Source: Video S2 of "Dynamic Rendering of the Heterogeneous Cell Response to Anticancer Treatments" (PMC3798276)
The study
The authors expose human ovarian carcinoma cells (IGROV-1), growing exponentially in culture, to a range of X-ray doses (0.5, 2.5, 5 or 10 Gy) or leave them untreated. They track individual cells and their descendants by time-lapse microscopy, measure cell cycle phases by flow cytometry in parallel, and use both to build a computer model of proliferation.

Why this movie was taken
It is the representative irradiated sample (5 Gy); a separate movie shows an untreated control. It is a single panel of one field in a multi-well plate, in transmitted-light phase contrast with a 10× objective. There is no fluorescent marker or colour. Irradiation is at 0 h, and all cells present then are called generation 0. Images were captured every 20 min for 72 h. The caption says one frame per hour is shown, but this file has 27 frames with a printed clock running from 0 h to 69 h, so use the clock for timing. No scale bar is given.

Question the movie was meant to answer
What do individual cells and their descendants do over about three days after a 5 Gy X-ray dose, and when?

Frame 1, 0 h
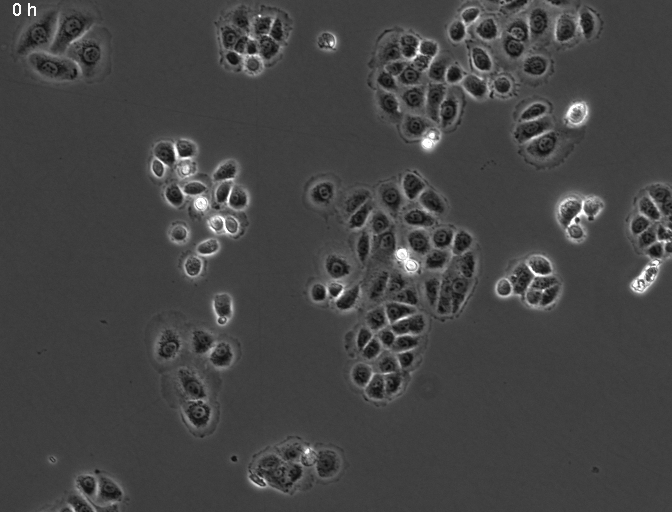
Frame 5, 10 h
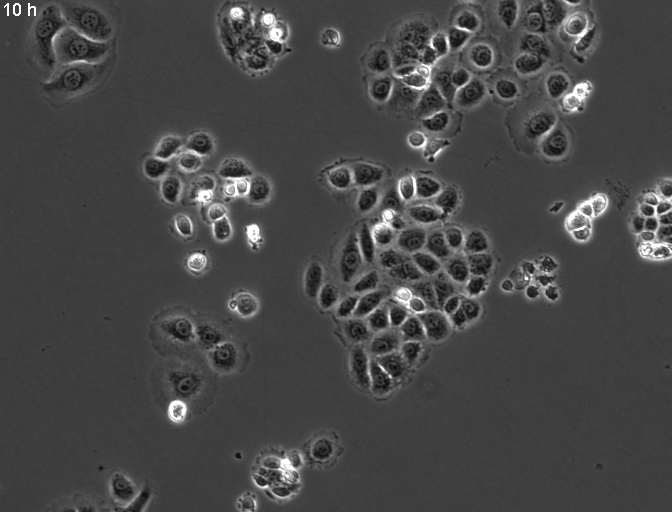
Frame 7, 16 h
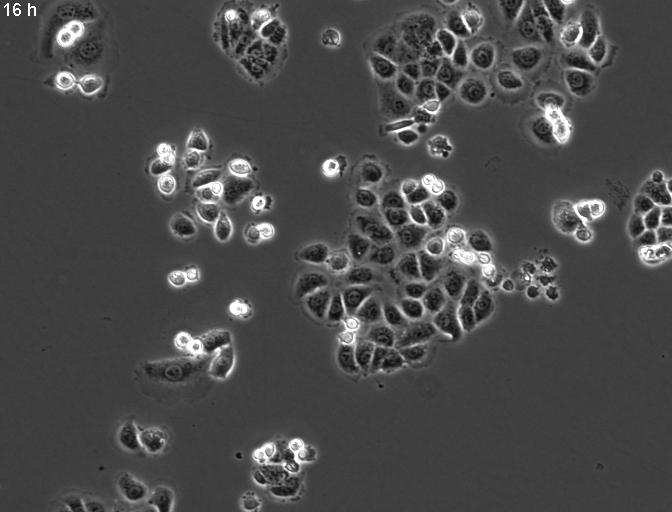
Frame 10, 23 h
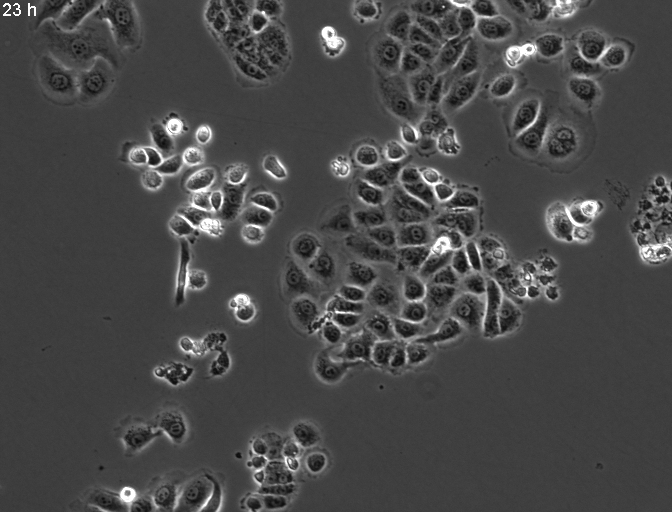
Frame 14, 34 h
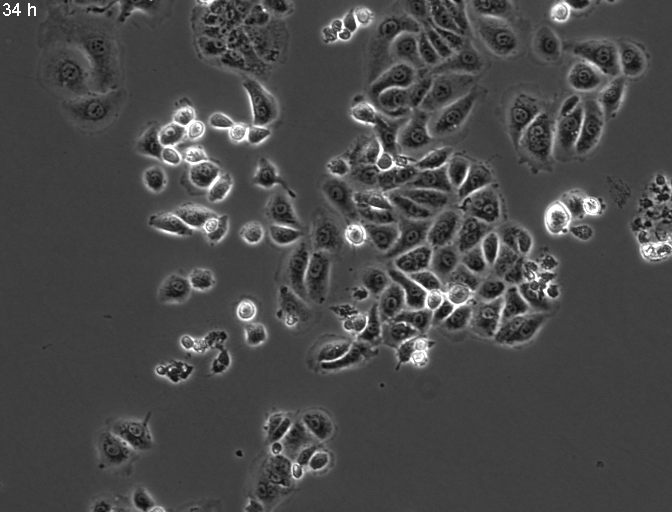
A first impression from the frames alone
An isolated lineage stays rounded and lobed for about 15 h, then spreads as two cells and apparently divides again. Seen: the cell is one spread unit with a satellite bead from 0 to 13 h, rounds by 16 h, stays a bright cluster of two or three lobes from 18 to 29 h, is a bright pair at 31 h, and lies as two attached cells at 37-42 h. One rounds at 45 h and three bodies are present from 48 h. The notes describe the pieces but do not join them. Established: rounding for many hours after damage often ends in death or slippage. Inference: either it divided near 16 h and its daughters took half a day to spread, or mitosis was extremely prolonged. Both mean that scoring it dead at 24 h would be wrong, and that a descendant kept cycling after the delay.

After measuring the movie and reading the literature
Irradiated cell divides; its daughters flatten slowly
After 5 Gy of X-rays one isolated cell divided at about 16-18 h, its two daughters took until about 37 h to lie flat together, and one of them divided again near 45-48 h; unequal flattening of sisters also occurs in some untreated cells, but this lineage stayed bright for longer than the one untreated cell measured.

What could not be tested comes first. Frames are 2-3 h apart with no nuclear marker, so cytokinesis was not seen, and the cause of slow spreading is unknown. The claim covers one lineage.

Within that limit the trace holds. An isolated cell with a bead from 0 h rounds at 16 h, is compact at 18-29 h, a bright pair at 31 h, and two apposed cells at 37-42 h. One rounds at 45 h and three cells are present at 48 h. The bright share of the outline is 2-4% before, 22-44% from 16 to 31 h, and 5-12% at 37-42 h, while area rises from 840 to 1,420-1,506 px. Neighbours are accounted for at 31-34 h, the largest change.

The first reader's single rounded cell is not right. By 18 h a flatter grey body already lies beside a bright one, and the third lobe is the old bead. Division at 16-18 h with slow re-spreading is therefore preferred to extreme mitosis. Both daughters brighten again at 29-31 h; this is unexplained, and a hidden division with a loss cannot be excluded. Which daughter later divided is also not known.

I then counted isolated first divisions by eye. Sisters were clearly unequal in 2 of 4 in the 5 Gy movie and 2 of 5 in the untreated movie. So unequal sisters do not require radiation, and they are not the rule in either movie. Duration speaks against a full match: control A lost most of its bright share within about 3-6 h of its 19 h division, to 4-8%, although its second daughter stayed small for longer. The irradiated lineage stayed bright to 31 h. With one measured lineage on each side, a radiation effect on duration is neither shown nor excluded. I withdraw control cell F as an example of a long-rounded cell that divides.

The source paper tracked every descendant at 20 min intervals, draws a lineage of this shape, and reports a 5 Gy generation-1 cycle of about 28 h, within the 27-32 h here. Its figures show no shape data. Unequal re-spreading of sisters is known in MCF10A cells with Ras and after loss of adhesion (PMC7614879).

The first reader's caution stands for this case: a bright outline at 24 h was not death, and a descendant divided. How often that is true was not measured. It is a small, mostly ordinary finding.

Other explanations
1. One extremely prolonged mitosis, 16-31 h (4%): for, compact and bright throughout; against, a flatter grey body beside a bright one at 18-26 h. 
2. A further division at 29-31 h with loss or death of one body (5%): would explain the re-brightening; against, two main bodies before and after, no debris seen, and a 12-13 h cycle. Cannot be excluded at 2-3 h sampling. 
3. Migrants replaced the lineage (2%): against, neighbours accounted for at 31-34 h. 
4. The bead became a daughter (1%): it precedes the division and stays small to 29 h.

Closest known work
PMC7614879 (opened, passages): nearest for shape. Sisters re-spread unequally in 37% of Ras-V12 MCF10A divisions against 2.5% of controls, resolving in the next interphase; also raised by loss of substrate adhesion. Differs: other cell line, minutes scale in the assays read, no radiation. 
PMC3798276 (source, opened): same division delay and cycling descendants; no re-spreading seen. 
PMC13082645 (opened, passages): X-irradiated MCF7 lineages to 5 Gy, transient arrest then daughters; no re-spreading in passages read. 
PMC10104879 (abstract opening only): mitotic cells cannot reinforce matrix adhesion. 
Left as new: only that one irradiated IGROV-1 lineage took many hours to re-spread and one descendant still divided.

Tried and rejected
Automatic tracking from the first seed drifted; replaced by checked manual seeds and outlines. Control tracking stopped when cells touched neighbours, and the left 5 Gy pair could not be tracked automatically, so its bright share was not measured. My earlier statement that control cell F stays round for a day and later divides is withdrawn: it is bright from about 1 h to at least 30 h, rounds at 18 h without visibly splitting, later looks lobed and then single again, so a productive division is not shown. The right-edge bright group and the crowded upper-right cells were looked at and not scored. Replacement, bead-as-daughter and repeated frames were tested and not supported.

